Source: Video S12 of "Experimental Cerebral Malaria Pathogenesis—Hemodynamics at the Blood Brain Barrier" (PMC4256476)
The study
The authors use intravital confocal microscopy through a craniotomy to film small blood vessels in the brain cortex of living, anaesthetised young CBA/CaJ mice. They compare mice infected with Plasmodium berghei ANKA (PbA) that have experimental cerebral malaria (ECM), mice infected with P. yoelii 17XL that have very high parasitemia without neurological signs, and uninfected controls.

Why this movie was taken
It is one of a set in which different blood cell types are labelled in turn; this one is for monocytes. It shows a cortical postcapillary venule in a PbA-infected mouse with ECM (day 6–8 after infection). Green: PE-conjugated antibody against CD14, injected into the blood, shown in false colour. Red: Evans blue, injected to show the vessel lumen; unlabelled blood cells appear dark against it. The parasite line used carries GFP, but the caption does not say whether it is displayed. Single panel, 50 frames, about 1.6 s apart by the printed clock (0 to 79.87 s). Scale bar 20 µm.

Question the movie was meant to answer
Where is the CD14 label found in and around the venule, and how do the labelled cells behave over time?

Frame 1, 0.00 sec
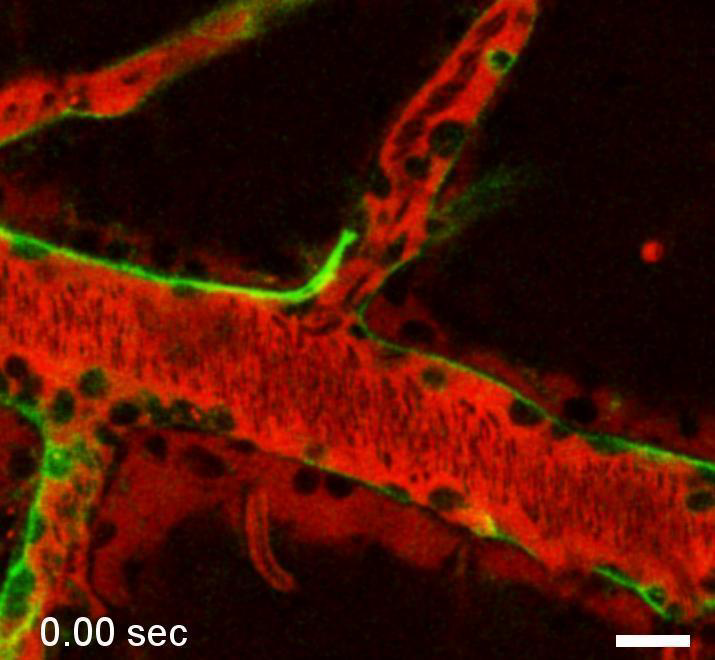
A postcapillary venule about 35–40 µm wide drains blood from smaller cortical branches. Its endothelium, sealed by tight junctions, normally holds plasma proteins in and lets few leukocytes adhere. In ECM, inflamed endothelium is thought to capture leukocytes, which narrow the lumen and accompany barrier failure. This movie asks which wall-associated elements carry CD14, an LPS co-receptor typical of monocytes, and whether labelled cells stick, crawl or detach.

The venule already looks inflamed. Rounded cells roughly 7–10 µm across, excluding Evans blue and so probably leukocytes, line the wall and cluster at the lower-left branch mouth. Some have faint to moderate CD14 signal and others almost none, so probably not all are monocytes. The strongest label instead forms thin, nearly continuous stretches along the venule wall, suggesting endothelial CD14 or bound antibody, though flattened monocytes are possible. Fine dark streaks in the central lumen are probably erythrocytes smeared by fast flow during scanning; individual cells are clearer in the upper side branch, where flow is probably slower.

Dimmer Evans blue surrounds the venule and outlines more unlabelled round cells, suggesting that plasma has leaked into the perivascular space. These cells may be emigrated leukocytes or resident perivascular macrophages; in another ECM imaging study monocytes were not seen to leave the vessels (PMC4102563). One frame cannot show whether leakage continues or which cells are stationary.

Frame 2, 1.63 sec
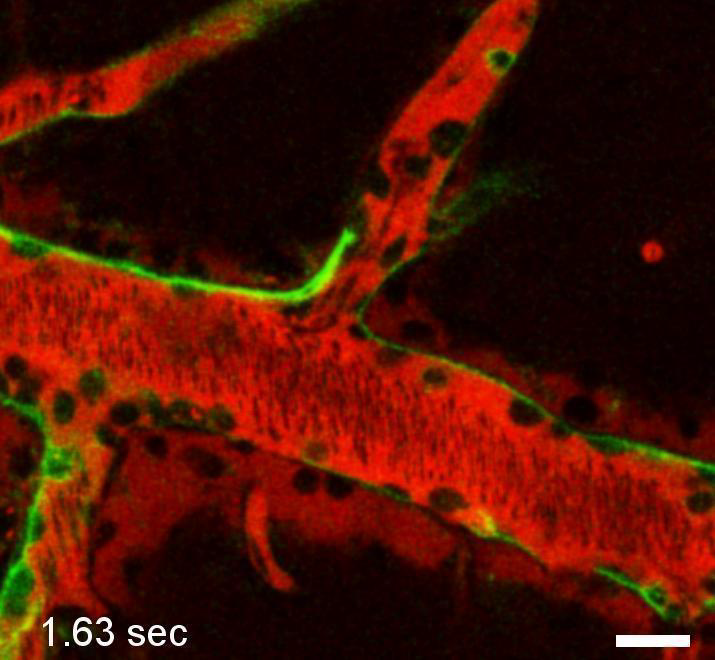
The leukocytes on the wall hold their places while blood moves past them, so they are arrested rather than drifting by. In the upper branch, the CD14-rimmed cell and the larger, weakly labelled cells below it stay put, while the chain of erythrocytes beside them is gone and mostly plasma fills that stretch. Holding still for 1.6 s rules out free flow and typical rolling at tens of micrometres per second, but crawling at about 10 µm/min would be too slow to see yet.

The arrested cells take up much of this branch's width, so they probably add resistance and force erythrocytes to thread around them. Erythrocytes seem to arrive unevenly: the lower-left branch now shows elongated streaks where rounder profiles lay before, and the dark cores in the small capillaries have changed, so these vessels are probably still perfused.

The strong CD14 stretches along the wall have not moved, which fits endothelial label but does not exclude flattened, adherent monocytes.

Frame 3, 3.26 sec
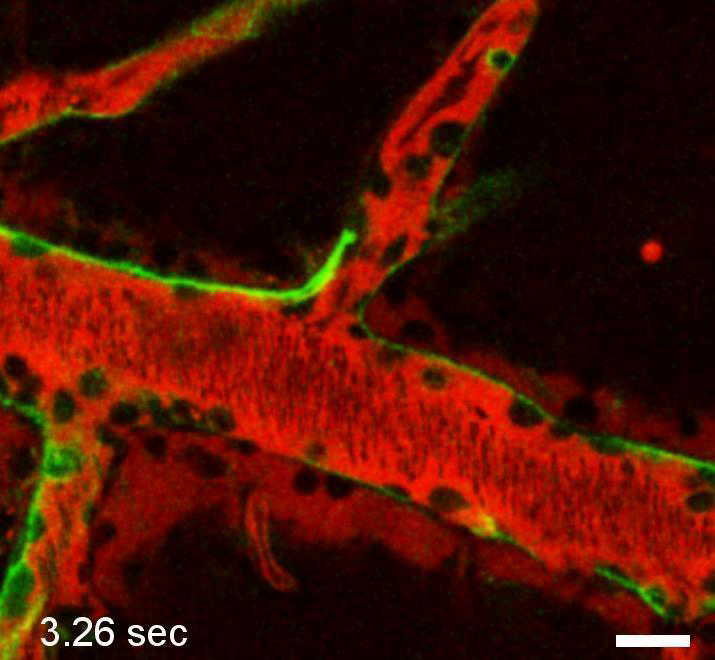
Erythrocytes are again passing through the upper branch, and they do so in the space the arrested leukocytes leave open. A long dark streak, either a file of red cells or a few smeared by motion during the scan, now runs along the wall opposite the large adherent cell. The stretch between these cells and the venule holds mostly plasma. This supports the earlier idea that adherent cells confine erythrocytes to a narrower channel, though bunched delivery from upstream could also explain the gaps.

The small vessels show similar intermittent traffic. The capillary below the venule has gained a dark core lined by plasma, while the capillary seen in cross-section has lost its core, so red cells are probably still entering and leaving both.

The wall-bound leukocytes, whether weakly or strongly CD14-labelled, remain in place, as do the bright CD14 stretches. The CD14-positive cell in the lower-left branch looks slightly altered in outline, but too little to call crawling.

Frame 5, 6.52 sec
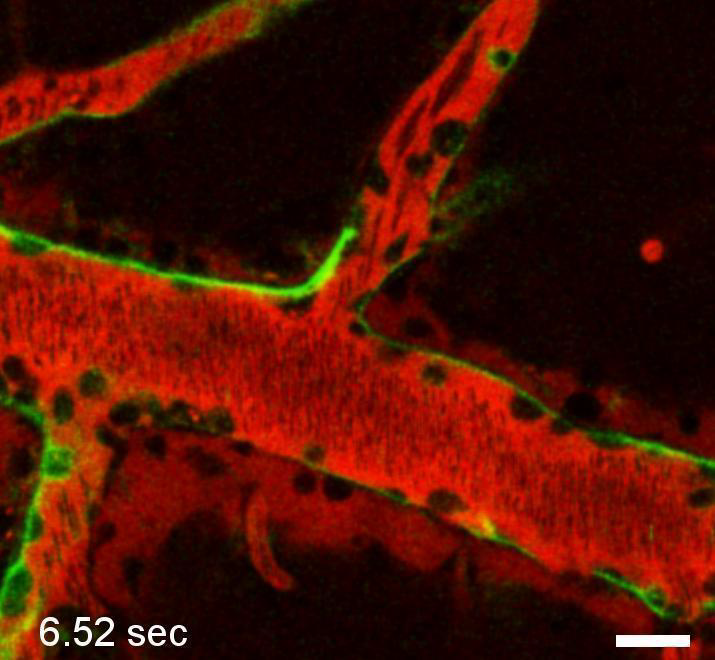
The upper branch's red-cell supply has recovered: erythrocytes now stream past the arrested leukocytes and into the stretch before the venule, which held mostly plasma 3 s ago. Since the adherent cells have not moved, they narrow the branch without plugging it. The gap probably reflected uneven delivery from upstream as well as the fixed obstruction.

Flow stays intermittent elsewhere. The capillary beside the venule loses most of its red-cell core and fills with plasma. In the upper-left vessel, fine streaks give way to rounder profiles, suggesting that its erythrocytes have slowed, although a change in their orientation is possible.

The CD14-rich cell in the lower-left branch now sits closer to the wall, its lumenal edge drawn in by 1–2 µm while neighbouring cells hold still. It may be flattening or shifting, or flow may be pressing on it; sustained displacement would be needed to call this crawling. The bright wall label and the perivascular cells and dye show no clear change.

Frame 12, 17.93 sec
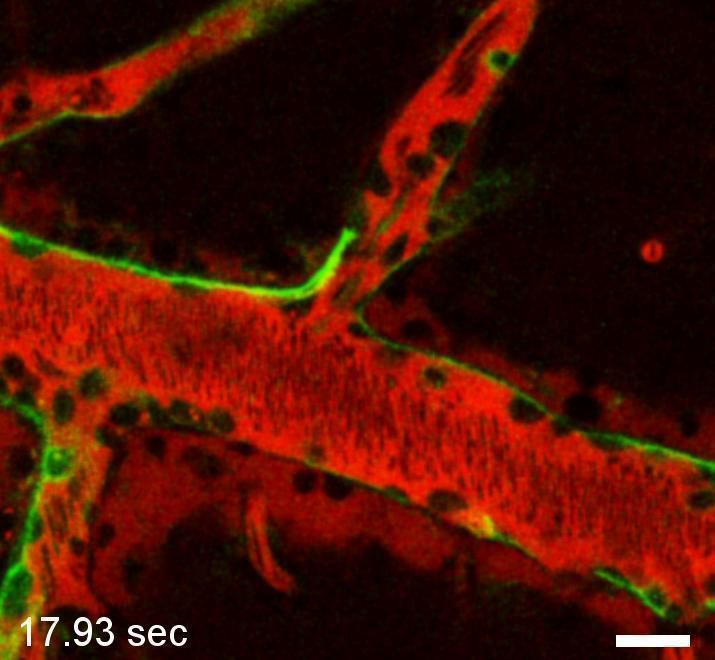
The arrested leukocytes have now held their positions for nearly 18 s while red-cell traffic past them keeps switching on and off. In the upper branch, plasma-filled stretches alternate with erythrocyte files within one or two frames, although the obstructing cells stay fixed. This again points to uneven upstream delivery superimposed on a constant narrowing. Firm adhesion, probably integrin-mediated, would resist this fluctuating shear.

The CD14-rich cell in the lower-left branch has moved no further, so its earlier 1–2 µm change does not develop into crawling here.

In the upper-left vessel, an unlabelled round cell appears around 13 s and lingers, shifting only about a micrometre by 18 s. It is probably a leukocyte or erythrocyte that has slowed near the wall, supporting sluggish flow there.

Brief, thin streaks in the CD14 display channel cross the venule lumen near 15–16 s, as though small labelled objects were passing quickly. They could be CD14-positive cells or fragments, or GFP-expressing parasites if that signal is included. The wall label and perivascular dye show no clear change.

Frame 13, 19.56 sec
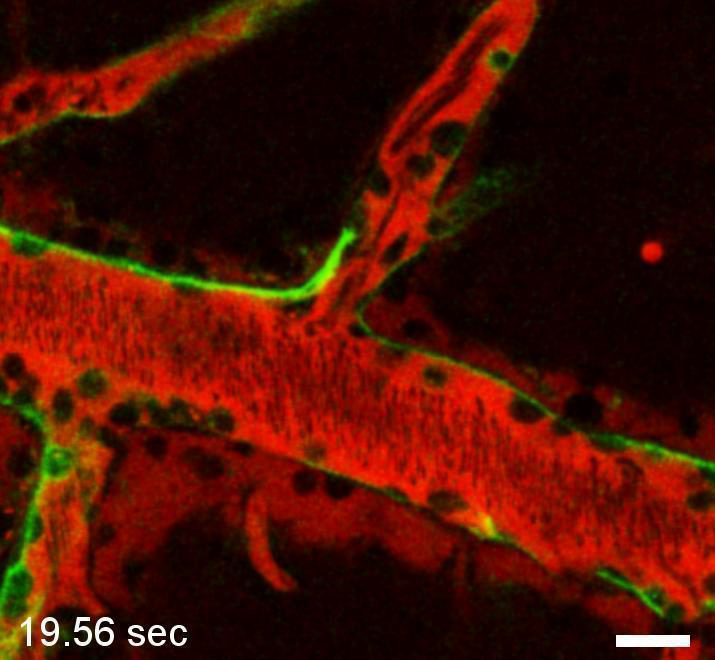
Erythrocytes in the upper branch thread the channel left by arrested leukocytes. A long dark file, or a few cells smeared by motion, runs along the wall opposite the large adherent cell, then continues as a thin streak between leukocytes on both walls. Where leukocytes face each other, the open path is only a few micrometres wide, probably forcing erythrocytes into near-single file and raising local resistance. A spindle-shaped, largely unlabelled cell near the branch mouth also holds its place as blood passes, so it is probably an adherent leukocyte.

Weakly labelled streaks among the passing cells at 17.93 s are gone, so that signal was in transit, unlike the fixed wall label; its source remains unclear.

Both small capillaries near the venule lose their dark cores and fill with plasma, continuing the intermittent red-cell supply. The CD14-bearing wall stretches and rimmed cells have not shifted, and no cell visibly detaches or crawls.

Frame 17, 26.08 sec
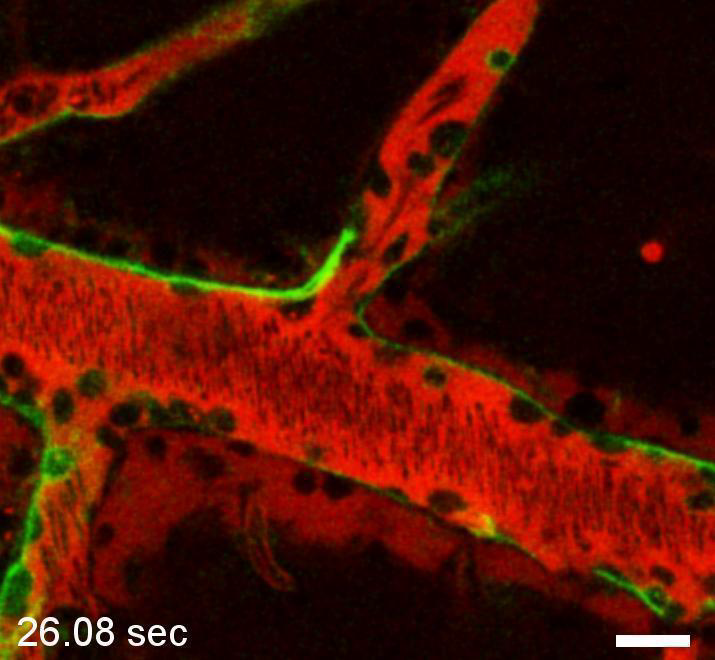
Fast-moving, strongly labelled objects pass through these vessels without being captured, while the arrested leukocytes hold on. At about 21 s, a bright streak roughly 10 µm long but only 2–3 µm wide crosses the lower-left branch mouth beside the CD14-rich cell and is gone by the next scan. Smaller streaks appear briefly in the venule lumen until about 24 s. Their slant and narrowness resemble the motion-smeared erythrocytes, whereas a rounded monocyte should leave a broader mark. This modestly favours GFP-expressing parasites inside red cells, if GFP is displayed, though CD14-bearing fragments remain possible.

Erythrocytes re-enter the capillary below the venule by 21 s, thin out around 23 s and then fill its core again, leaving a thin plasma sleeve. In the upper branch, a long file gives way to a short cluster followed by plasma. Supply therefore keeps fluctuating around a fixed obstruction: after 26 s, the adherent cells and CD14-labelled wall show no clear displacement.

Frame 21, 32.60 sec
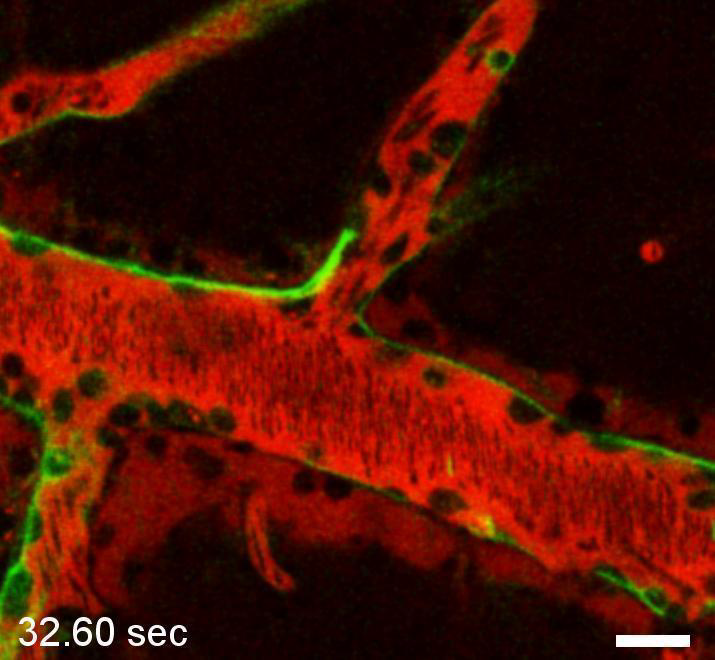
The arrested leukocytes still hold the venule and upper branch at a fixed width while red cells squeeze past. At 29 s a small, dark round cell appears in the open channel opposite the large adherent cell. It is gone by the next scan, leaving elongated files, so it was in transit and was probably an erythrocyte seen face-on or a briefly slowed cell. In the cross-sectioned capillary a red-cell core returns, while plasma widens in the capillary below the venule, so both remain perfused unevenly.

In the upper-left vessel, an unlabelled round cell stays in place throughout this interval. If it is the one that appeared near 13 s, it is now more likely an adherent leukocyte than a slow erythrocyte.

Narrow labelled streaks keep crossing the venule, again slanted like the smeared red cells. At 31 s a fainter labelled outline about 21 µm long and 3 µm wide lies along the upper wall near the venule's narrower end, for one scan only. It may be a CD14-positive monocyte passing close to the endothelium without sticking, though one scan cannot establish rolling.

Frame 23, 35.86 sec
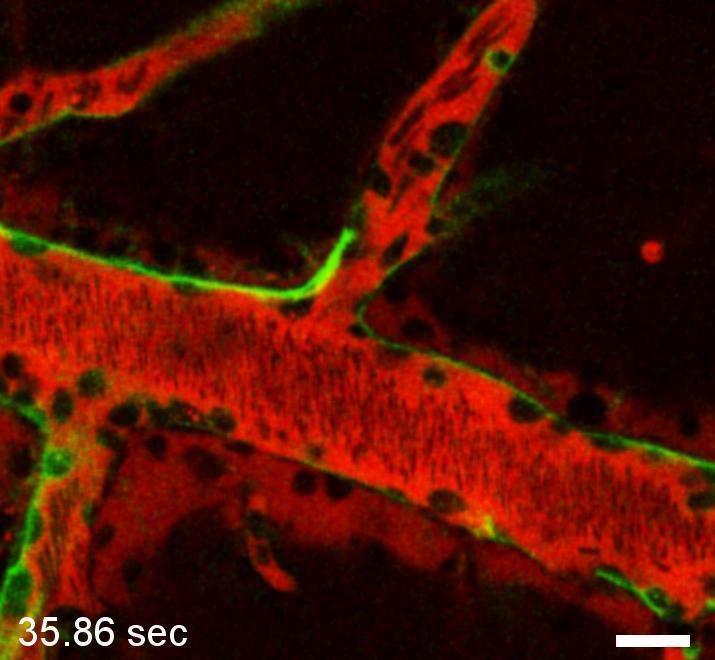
A cell has entered the small capillary below the venule and now fills nearly its whole width, changing how red cells move there. Through 34 s, erythrocytes ran through it as a thin, smeared core in a plasma sleeve. By 35.86 s a dark, faintly labelled body blocks the end nearer the venule, with a pocket of plasma on one side and a rounded red-cell profile on the other, suggesting that flow has slowed. Its width and faint label favour a leukocyte, possibly a weakly CD14-positive monocyte, squeezing through. Leukocytes are stiffer than erythrocytes and can stall capillaries, but a slowed or infected red cell is also possible, and one scan cannot show arrest.

The cross-sectioned capillary loses its red-cell core, and the upper branch's outlet returns to plasma after a file passes at 34 s. The adherent leukocytes and CD14-labelled wall remain fixed, including the unlabelled round cell in the upper-left vessel, strengthening the case that it is adherent.

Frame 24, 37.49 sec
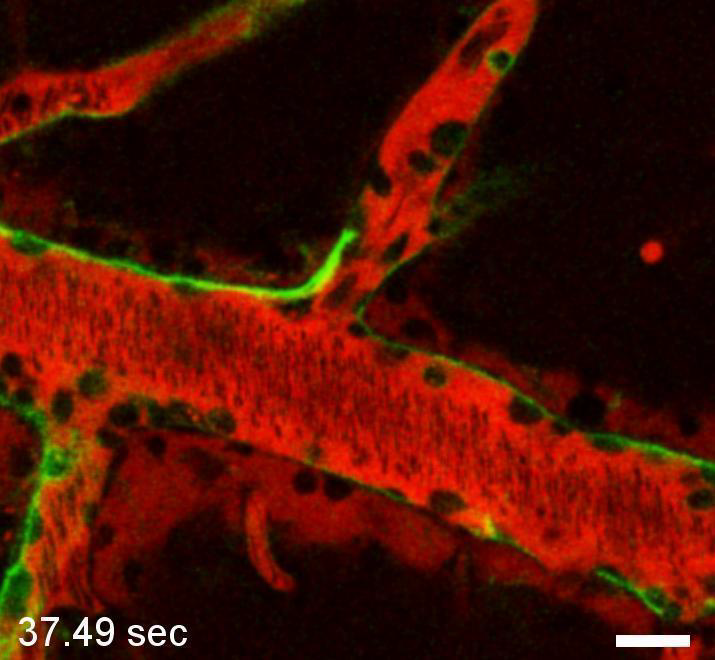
The cell that filled the capillary below the venule did not lodge there. Within one scan the dark, faintly labelled body and the red-cell profile beside it are both gone, and plasma fills the segment apart from a thin dark streak at the far end. The cell was therefore in transit, and any stall lasted less than about 3 s. A deformable leukocyte that squeezed through still fits, but such quick clearance makes a slowed erythrocyte about as likely.

In the upper branch, the long files alongside the large adherent cell give way to plasma, while a thin streak threads between the facing leukocytes and an elongated dark profile, probably an erythrocyte, appears in the mouth. In the upper-left vessel, finer streaks replace coarser profiles around the fixed round cell, suggesting faster flow there.

The adherent leukocytes and the CD14-labelled wall do not move, so firm adhesion persists in the venule and its branch while the capillary clears.

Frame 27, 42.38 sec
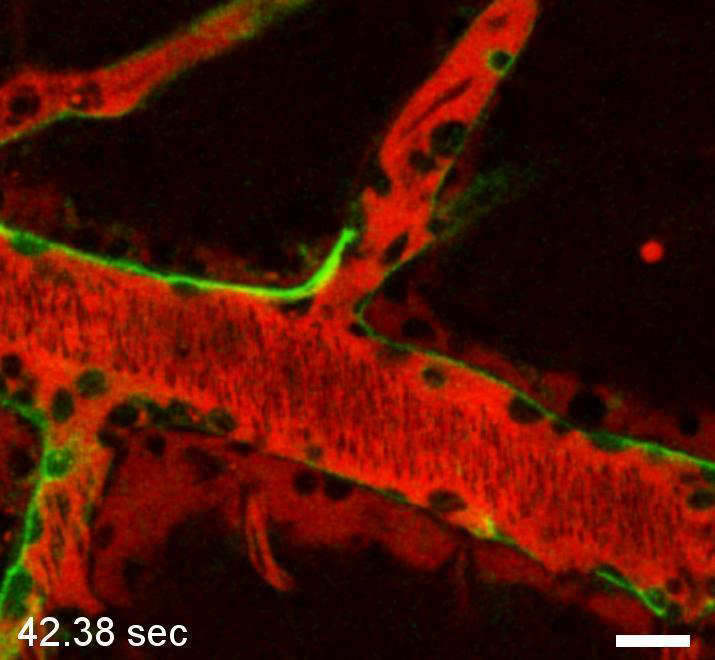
A small round cell lodges beside the CD14-rimmed leukocyte on the lower wall, at the venule's narrower end. It is about 5 µm across, has no visible CD14 rim, and from 39 s stays within about 1 µm of the same place while thin erythrocyte streaks pass it. It may be a small leukocyte held by the rimmed cell or the endothelium, or a red cell caught in their slow-flow shelter.

The capillary that briefly held a wide cell is carrying erythrocytes again. By 39 s a thin dark core runs along the segment below the venule, flanked by plasma, and it persists through 42 s, so that cell's passage left no lasting block.

Supply to the upper branch still comes in bursts. The elongated profile in its mouth clears by 40.75 s, confirming that it was in transit. A long erythrocyte file then occupies the upper stretch and, by 42.38 s, another or the same file lies opposite the large adherent cell, while the outlet holds mostly plasma. The spindle-shaped cell near the mouth stays put throughout, supporting adhesion.

In the upper-left vessel, most streaks give way to plasma around the round cell. A second dark profile with a dye-bright centre also persists there, so it too is probably an arrested cell. The leukocyte cluster and CD14-labelled wall remain fixed.

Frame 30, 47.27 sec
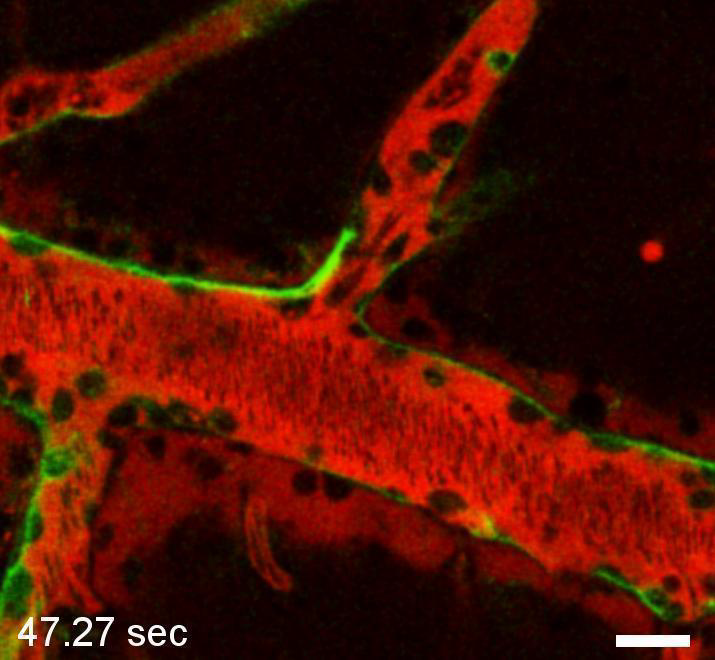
Erythrocytes reach the upper branch in closely spaced bursts and now extend through its outlet. Looser, clumped groups alternate with long files beside the large adherent cell. The branch mouth, mostly plasma until about 45 s, holds streaks and elongated red-cell profiles by 47 s. The adherent leukocytes, including the spindle-shaped cell, keep their places, so renewed upstream delivery explains the recovery better than release of an obstruction. The capillary below the venule also keeps its red-cell core.

The small unlabelled cell beside the CD14-rimmed leukocyte on the lower wall is still there in every scan, now about 8 s after it lodged. Free flow and rolling at several µm/s are excluded, so it is tethered or sheltered, although it touches the rimmed cell more than the wall.

The round cell in the upper-left vessel shifts by about 1 µm as streaks return around it, perhaps jostled by flow or crawling. Narrow labelled objects still cross the venule without sticking, and its CD14-labelled wall is unchanged.

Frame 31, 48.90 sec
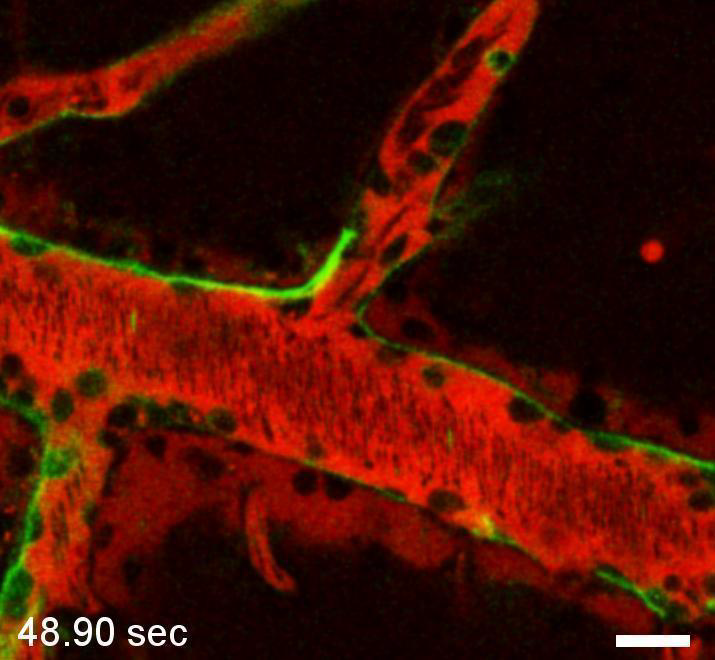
Erythrocytes in the upper branch re-form from a loose clump into a long file. It runs along the wall opposite the large adherent cell, while the red-cell profiles in the branch mouth thin to narrow streaks in plasma. The large cell, its smaller neighbour and the spindle-shaped cell stay put, so the open channel is unchanged and only the packing and delivery of erythrocytes vary. The capillary below the venule carries a less distinct red-cell core and more plasma.

Two narrow labelled objects, about 5–6 µm long and 2 µm wide, now lie within the venule stream, far from either wall and aligned with the smeared erythrocytes. They were not there one scan earlier, so they are in transit. This again fits something carried in or on fast-moving red cells, though CD14-bearing fragments remain possible.

The small unlabelled cell beside the CD14-rimmed leukocyte on the lower wall still holds its place, with an erythrocyte profile slipping past on its lumenal side. The CD14-labelled wall and its arrested leukocytes are unchanged.

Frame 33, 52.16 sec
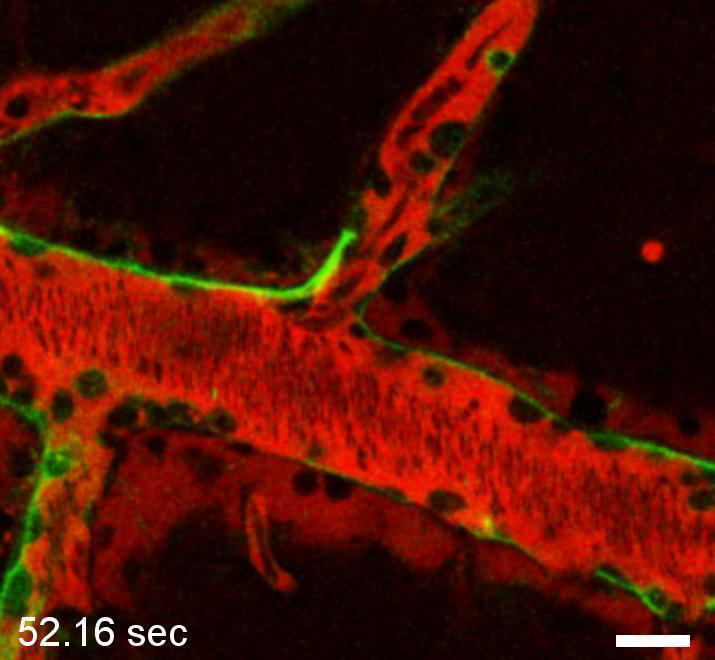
A blood cell lets go of its resting place on the lower wall: the small unlabelled cell beside the CD14-rimmed leukocyte is still there at 50.5 s and gone at 52.16 s, after about 11 s. The rimmed cell does not move, so firm and brief attachment coexist at the same spot. Whether the released cell was a leukocyte or a sheltered red cell remains open.

Erythrocytes move through the upper branch in changing formation while the arrested leukocytes beside them stay fixed. Smooth, long files at 50.5 s give way by 52.16 s to a chain of rounded profiles opposite the large adherent cell. Elongated profiles reach the branch mouth and bend round the strongly CD14-labelled corner, toward the venule's wider end, suggesting that the venule drains that way. Less smearing in the chain suggests that those cells briefly slowed or turned, so flow in the narrowed channel is probably pulsing as well as unevenly supplied.

In the lower-left branch, plasma replaces some of the red-cell streaks, while the capillary below the venule keeps its core.

The two labelled objects in the venule are gone within one scan. Another, about 4 µm long, passes the leukocyte cluster at 52.16 s, again with no sign of capture. The label still divides into a fixed wall population and small objects in transit.

